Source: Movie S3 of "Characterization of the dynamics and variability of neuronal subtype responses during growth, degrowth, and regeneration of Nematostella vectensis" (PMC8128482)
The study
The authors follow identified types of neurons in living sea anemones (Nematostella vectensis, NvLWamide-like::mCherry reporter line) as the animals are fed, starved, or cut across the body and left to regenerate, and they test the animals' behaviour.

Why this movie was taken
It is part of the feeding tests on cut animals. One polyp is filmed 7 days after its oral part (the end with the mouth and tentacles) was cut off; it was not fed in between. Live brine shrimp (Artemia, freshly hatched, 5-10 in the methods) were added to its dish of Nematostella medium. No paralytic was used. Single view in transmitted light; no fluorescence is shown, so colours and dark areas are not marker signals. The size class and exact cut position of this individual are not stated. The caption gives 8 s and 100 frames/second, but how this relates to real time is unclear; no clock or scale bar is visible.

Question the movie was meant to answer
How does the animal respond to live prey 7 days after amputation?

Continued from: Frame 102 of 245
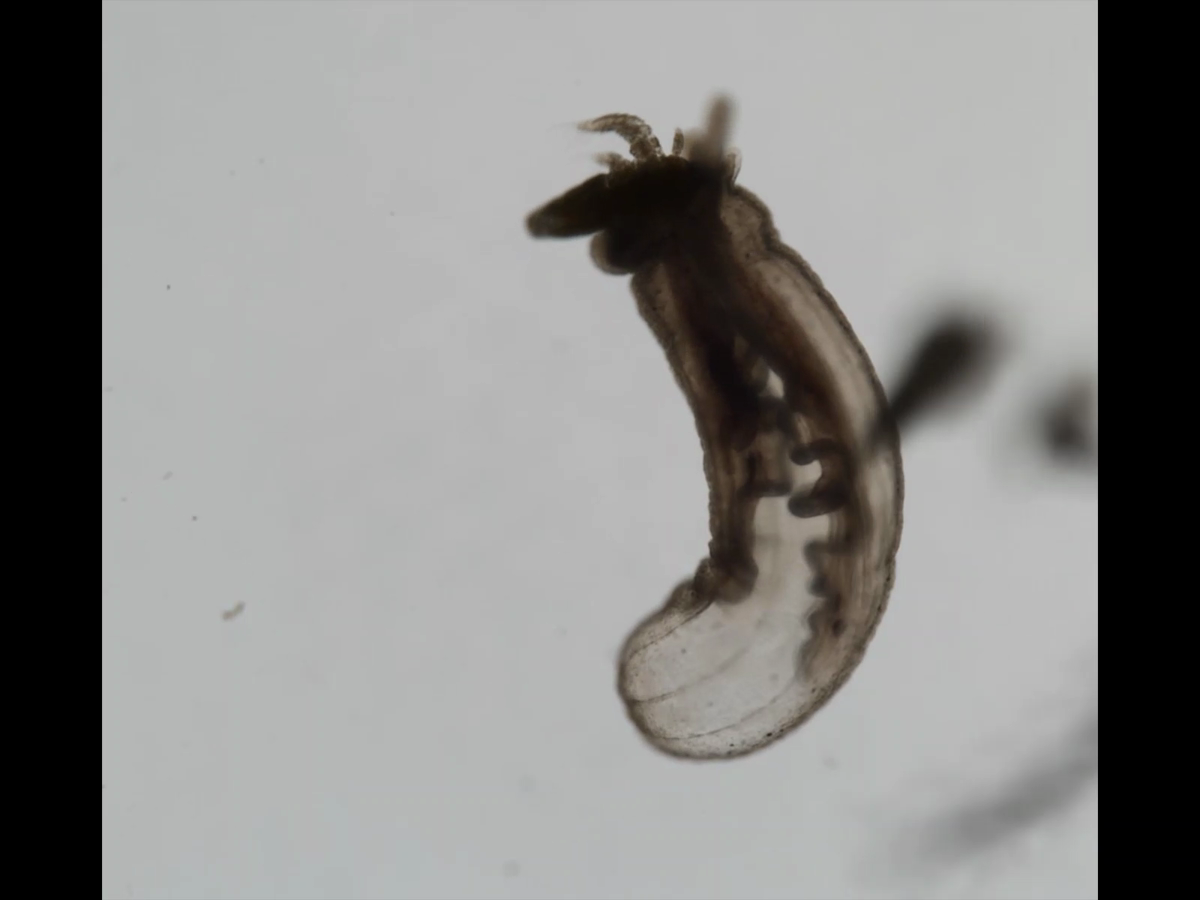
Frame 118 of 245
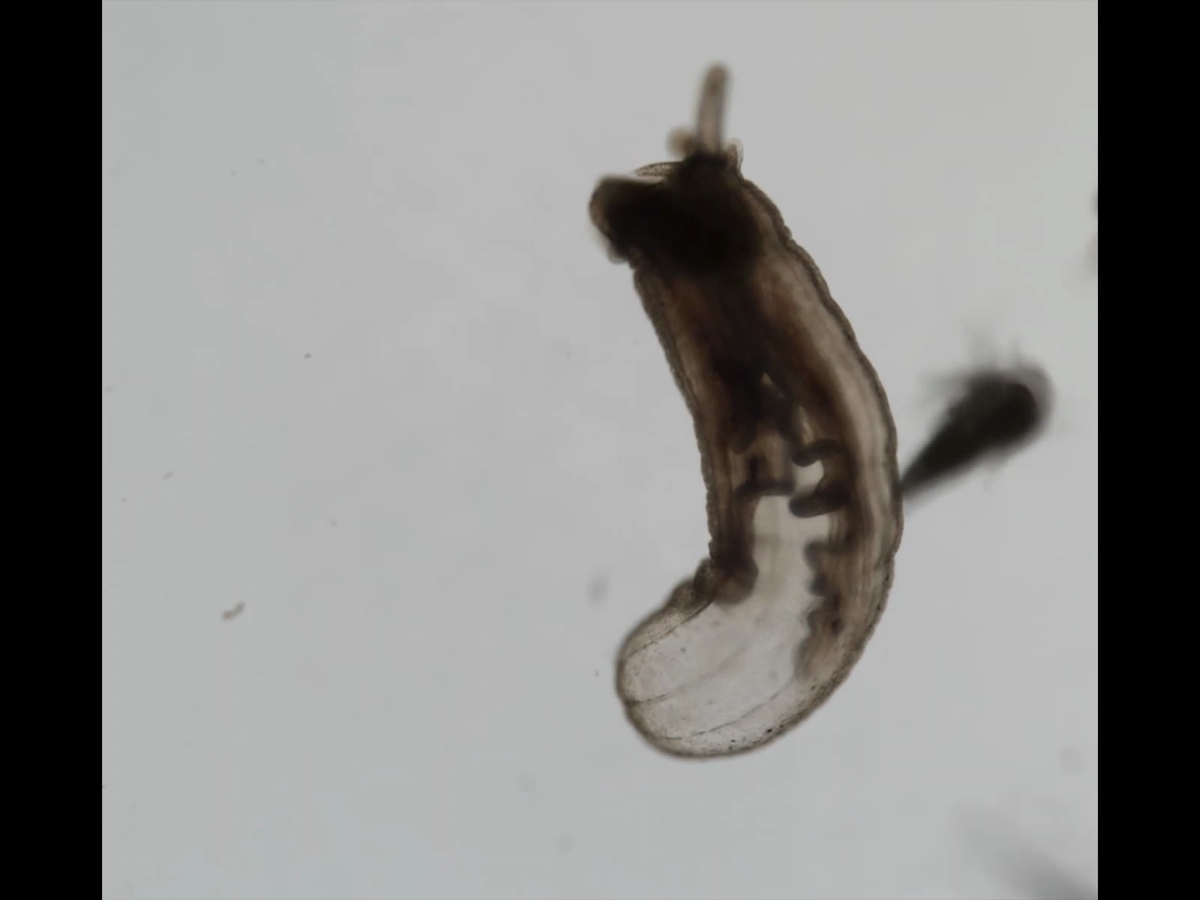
The polyp is now very probably swallowing the nauplius through its rebuilt mouth. The prey's free end draws in steadily and its arched limbs flatten and sink out of sight, until little more than one limb shows above the mouth. Meanwhile the dark mass inside the head broadens and fills the clear space along the far wall, which tentacles folding over the prey would not easily explain. In sea anemones the mouth opens around prey and the ciliated pharynx helps carry it inward. Muscle probably helps: in Nematostella the mesenteries, which carry the retractor muscles, reach the pharynx, while a survey of its five muscle groups lists none special to the pharynx (PMC4088927). Which of these acts here cannot be seen, and the lip itself is hidden. A rounded tentacle still caps the prey side, perhaps pushing.

The opposite tentacle lengthens into a slender, upright finger, so the crown does not contract as a whole. The lower column and foot barely change, so ingestion is largely a local oral action, without a visible whole-body squeeze.

A second Artemia tumbles beside the column, then from about frame 115 rests with its tail at the wall, limbs blurred by beating; whether it is tethered there or swimming is still unclear.

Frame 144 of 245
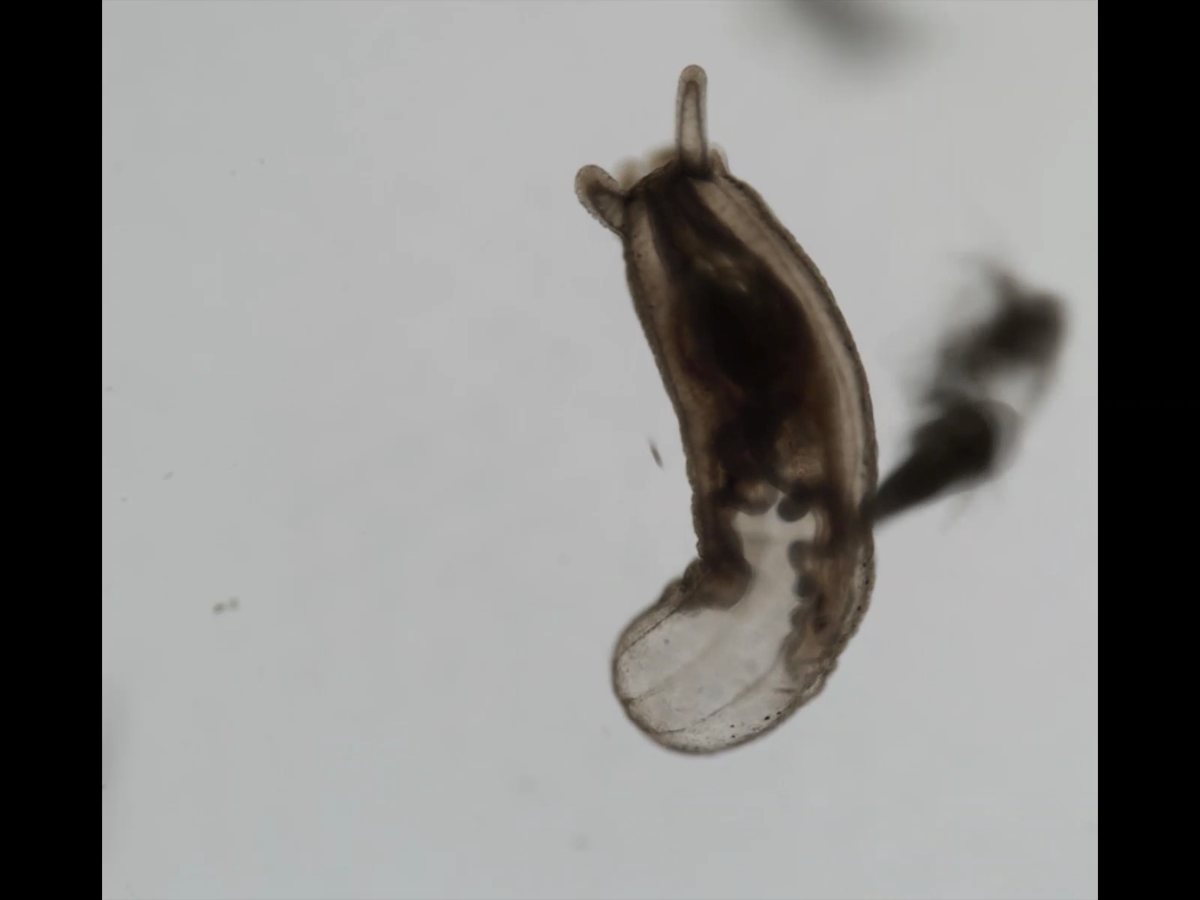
The polyp has now swallowed the nauplius, confirming the earlier reading: the rebuilt mouth and pharynx can take in whole prey. The dark bolus leaves the mouth, lies wholly inside the head by about frame 127, and slides steadily down the upper column. Behind it the pharynx narrows again into lengthwise bands, with clear space along both walls. The outer wall shows no travelling ring, so pharyngeal cilia and muscle, perhaps helped by mesentery shortening, are probably doing the transport. As the bolus descends, the mesentery loops below are crowded together and their gap shrinks; whether it has left the pharynx for the gut cavity is unclear.

The prey-side tentacle, now free, lengthens into a short finger while its neighbour stays upright, so the crown reopens as its load leaves. The foot stays inflated.

The second Artemia's tail keeps to the column as the body shifts, suggesting attachment, perhaps by column cnidocytes; simple overlap remains possible. Another Artemia beats beside it.

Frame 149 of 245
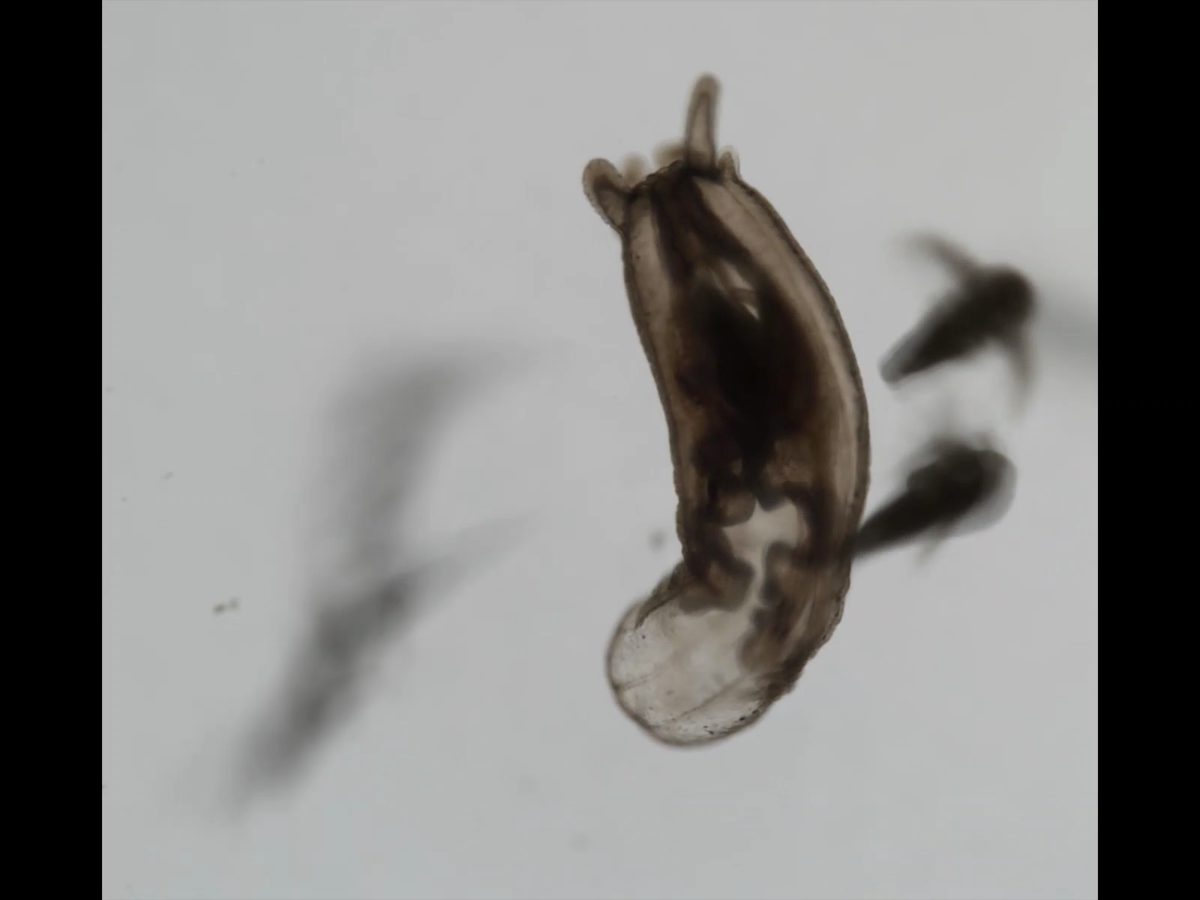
The polyp carries the swallowed nauplius slightly deeper while its foot begins to tighten and its lower mesenteries converge on the gut lumen. The foot's clear chamber loses about a third of its area within these few frames, while the upper column widens a little, so gut fluid has probably been pushed orally. This could swing the mesentery folds inward until they nearly close the gap, though mesentery shortening may contribute. In intact Nematostella, mesenteries press on food and digest it, but they do not visibly meet the bolus here.

The bolus advances only a little, and the slit behind it widens. Before the meal, similar bright slits marked the gut space between mesenteries just below the pharynx, so the bolus is probably leaving the pharynx for the gut cavity as the pharynx closes above it.

The second Artemia's tail tip follows the column wall as it shifts sideways, which strengthens the case for attachment over simple overlap. Its limbs still beat, so it is not paralysed. Another nauplius beats nearby with its tail clear of the wall, so its lingering does not show capture. The upright tentacle barely responds as a swimmer passes its tip.

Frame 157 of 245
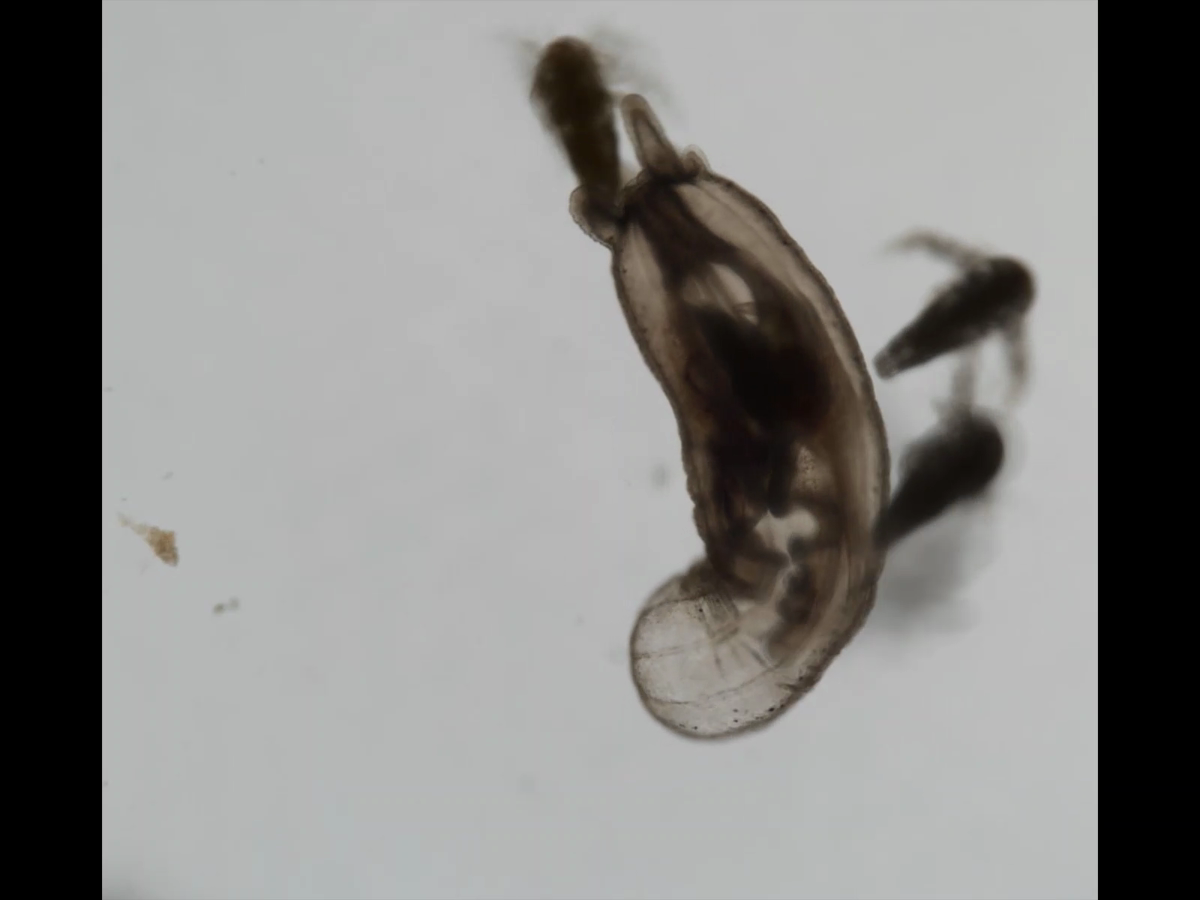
The polyp very probably catches another nauplius while its first meal is still settling, so its rebuilt crown is ready to take prey again. A swimmer approaches at frame 153. By frame 154 its tail end lies against the prey-side tentacle, where it remains despite vigorous limb beating. Nematocyst threads probably hold it, though none are visible. The tentacle rounds up around the tail, perhaps by contracting its longitudinal muscle.

The upright tentacle shortens and bends toward the prey as it arrives, then partly straightens. Such quick timing suggests a local touch response or nerve-net signal, although water movement could also push it.

Inside, the pharynx has closed to about its length before feeding, with a clear space between its inner end and the bolus, so the first prey now very probably lies in the gut cavity. The foot tightens and creases until frame 153, its clear chamber about half what it was before this squeeze began, and starts to reopen by frame 157. The tightening precedes the new contact, so it is not a reaction to it.

The nauplius at the column wall still follows the wall outward, further supporting attachment.

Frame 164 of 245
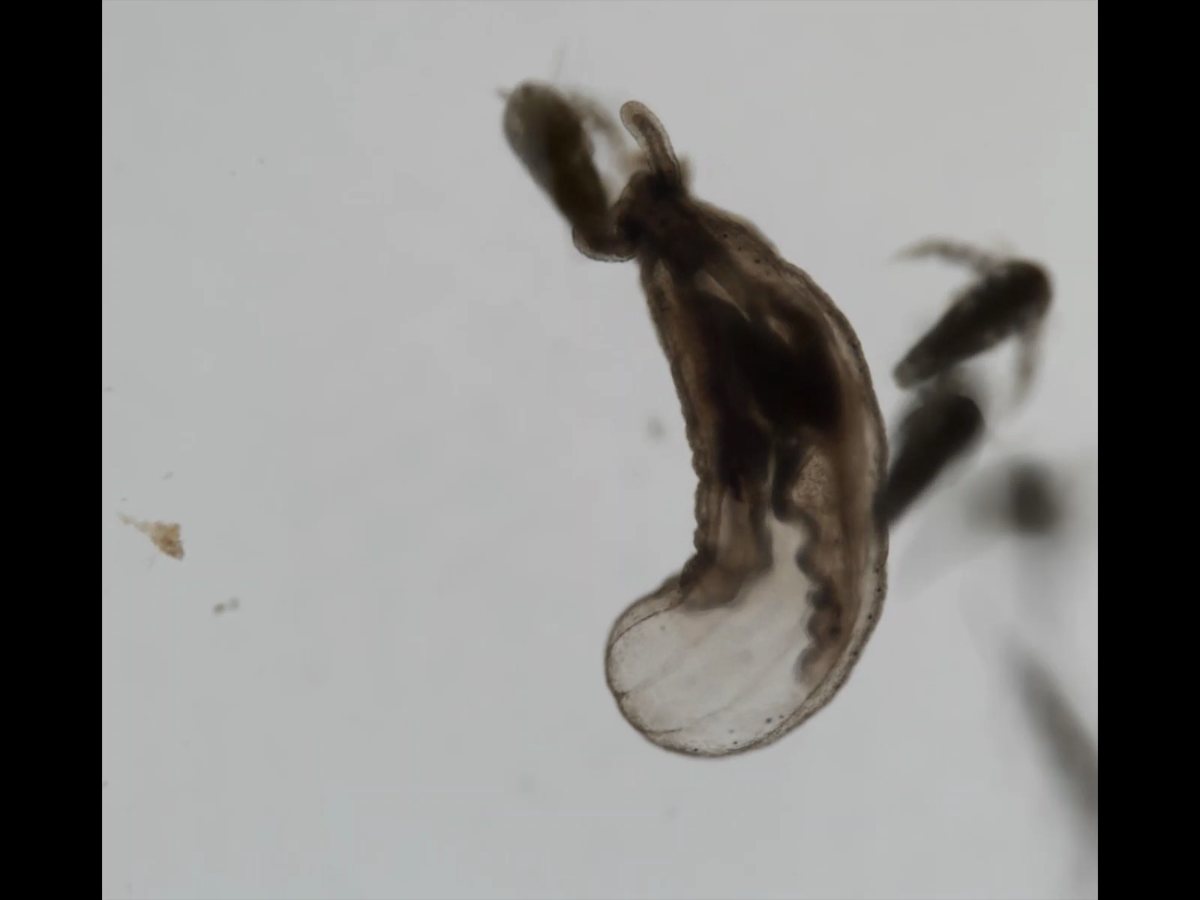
The polyp tightens its upper column while holding the second nauplius, and gut fluid has probably moved into the foot. From about frame 158 the upper column narrows, the clear spaces beside the pharynx shrink and the outer wall puckers. Over the same frames the lower mesenteries draw apart, leaving a wide clear lumen, and the foot swells to nearly twice its clear area and loses most of its creases. Circular muscle probably narrows the neck while longitudinal muscle puckers the wall.

A similar squeeze followed the first catch, and both began about four frames after contact, so a link to prey handling is plausible. Yet both times the foot had contracted before contact and was just refilling, so a rhythmic exchange of fluid between foot and upper column would look the same.

The catch now looks secure: the nauplius swings as its limbs beat, but its tail stays pinned while the prey-side tentacle curls under it. The other tentacle dips toward the prey around frame 159, then straightens.

The slit behind the first bolus narrows, probably because the neck compresses it; the bolus barely advances. Of the nauplii beside the column, the lower still pivots at the wall, while the upper holds its limbs nearly fixed, perhaps tethered or weakened.

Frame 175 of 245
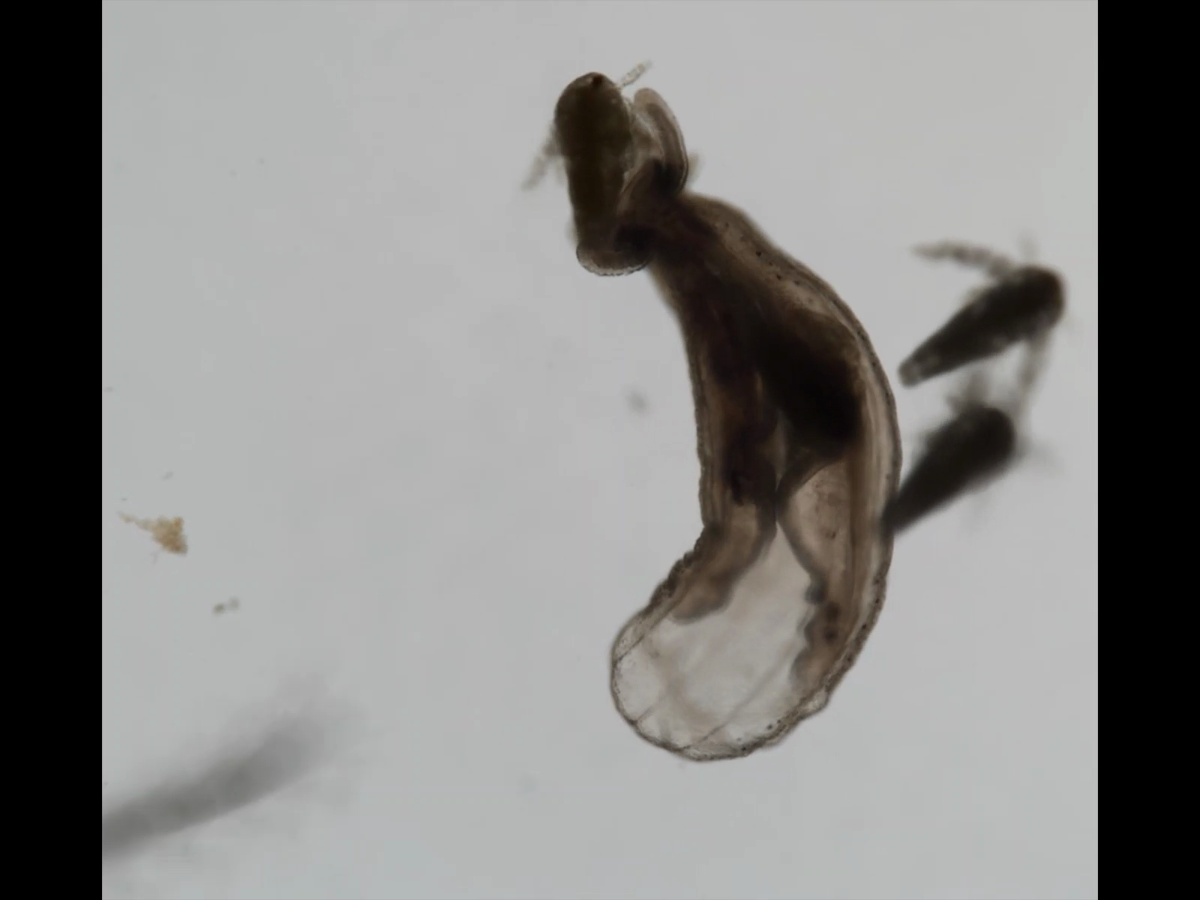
The polyp moves its first meal deeper while drawing the second nauplius in along its crown. The upper column keeps tightening until about frame 168, when it is only about 60% as wide as before the squeeze. The bolus slides a little further down, and the slit behind it closes. That slit is probably gut space below the pharynx, so the neck contraction is emptying it around the food. Just below, the folds converge on the lumen, and the beaded mesentery edge on the outer side straightens into a smooth, taut-looking border reaching up to the bolus. Its muscle may be pulling, or the descending bolus may be stretching it; digestive contact is possible but not shown.

At the crown, the held nauplius turns from leaning outward to nearly upright by frame 175, its tail still pinned by the curled tentacle and its body now alongside the upright one. Tentacle bending probably turns it, though its own limb strokes could contribute. Swallowing has not begun.

From about frame 173 clear space reopens below the crown as the foot shrinks slightly and puckers, so some gut fluid has probably returned orally. The nauplius at the column wall pivots outward around its fixed tail, still consistent with attachment.

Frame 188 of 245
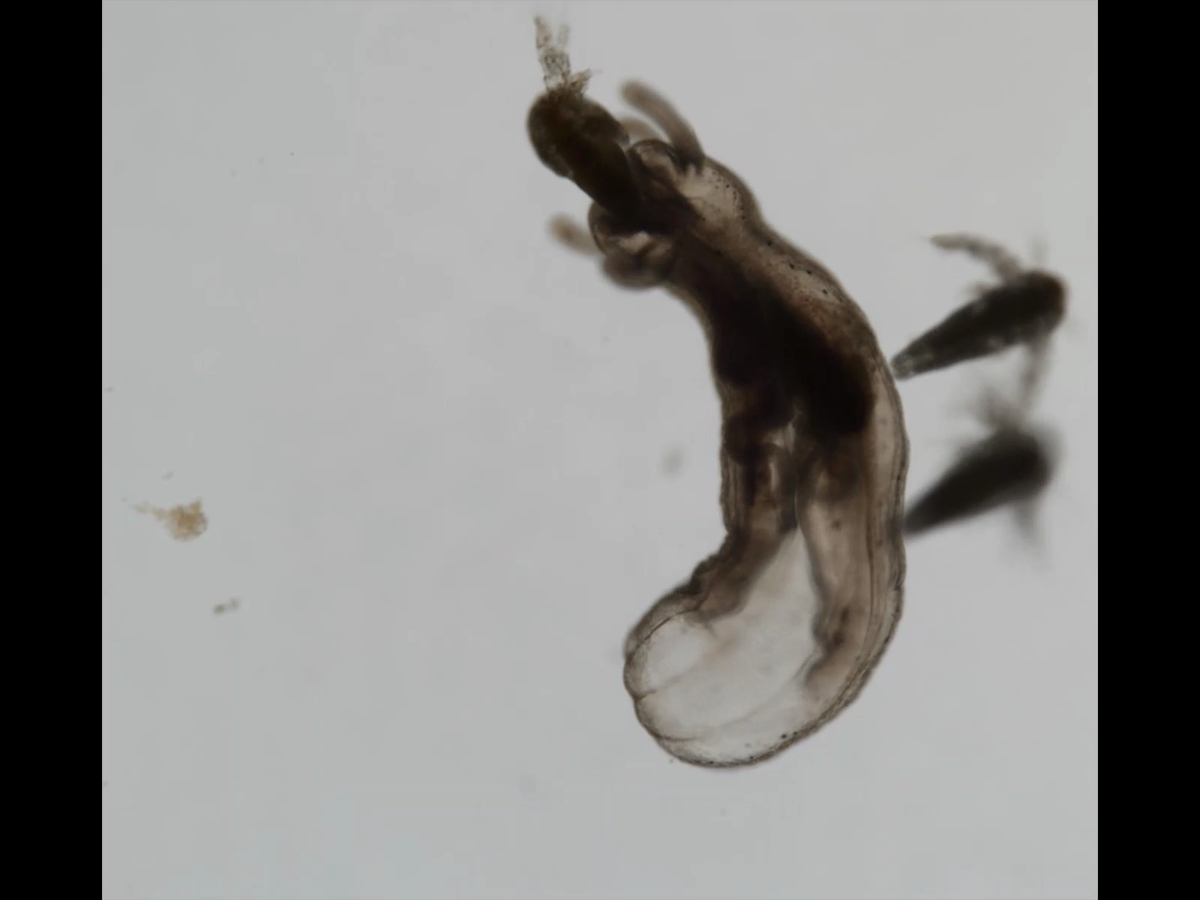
The polyp has probably begun to swallow its second nauplius tail-first, while the first is still in the upper column. The prey tilts from upright until it lines up with the head, and by frame 184 its narrow end points between the tentacles at the mouth. Its visible length then shortens as the tail disappears among dark oral tissue, though the lip is hidden. Its limbs, beating until about frame 181, now stay folded forward and sharp; venom or restraint could explain this.

The tentacles part around the prey and another extends on its near side, suggesting that the crown opens locally rather than contracting as a whole.

The foot tightens and puckers until about frame 180, losing a quarter of its clear area while the space under the crown widens, then refills by frame 188. Gut fluid has probably shuttled orally and back, and the refill overlaps the first intake. The first bolus barely descends. Rounded folds bulge beside and below it, and the mesentery border that looked taut slackens into a rounded fold; longitudinal shortening could bunch these folds.

The column wall shifts outward until it reaches the upper nauplius's tail, so that contact does not show capture; the lower one still follows the wall.

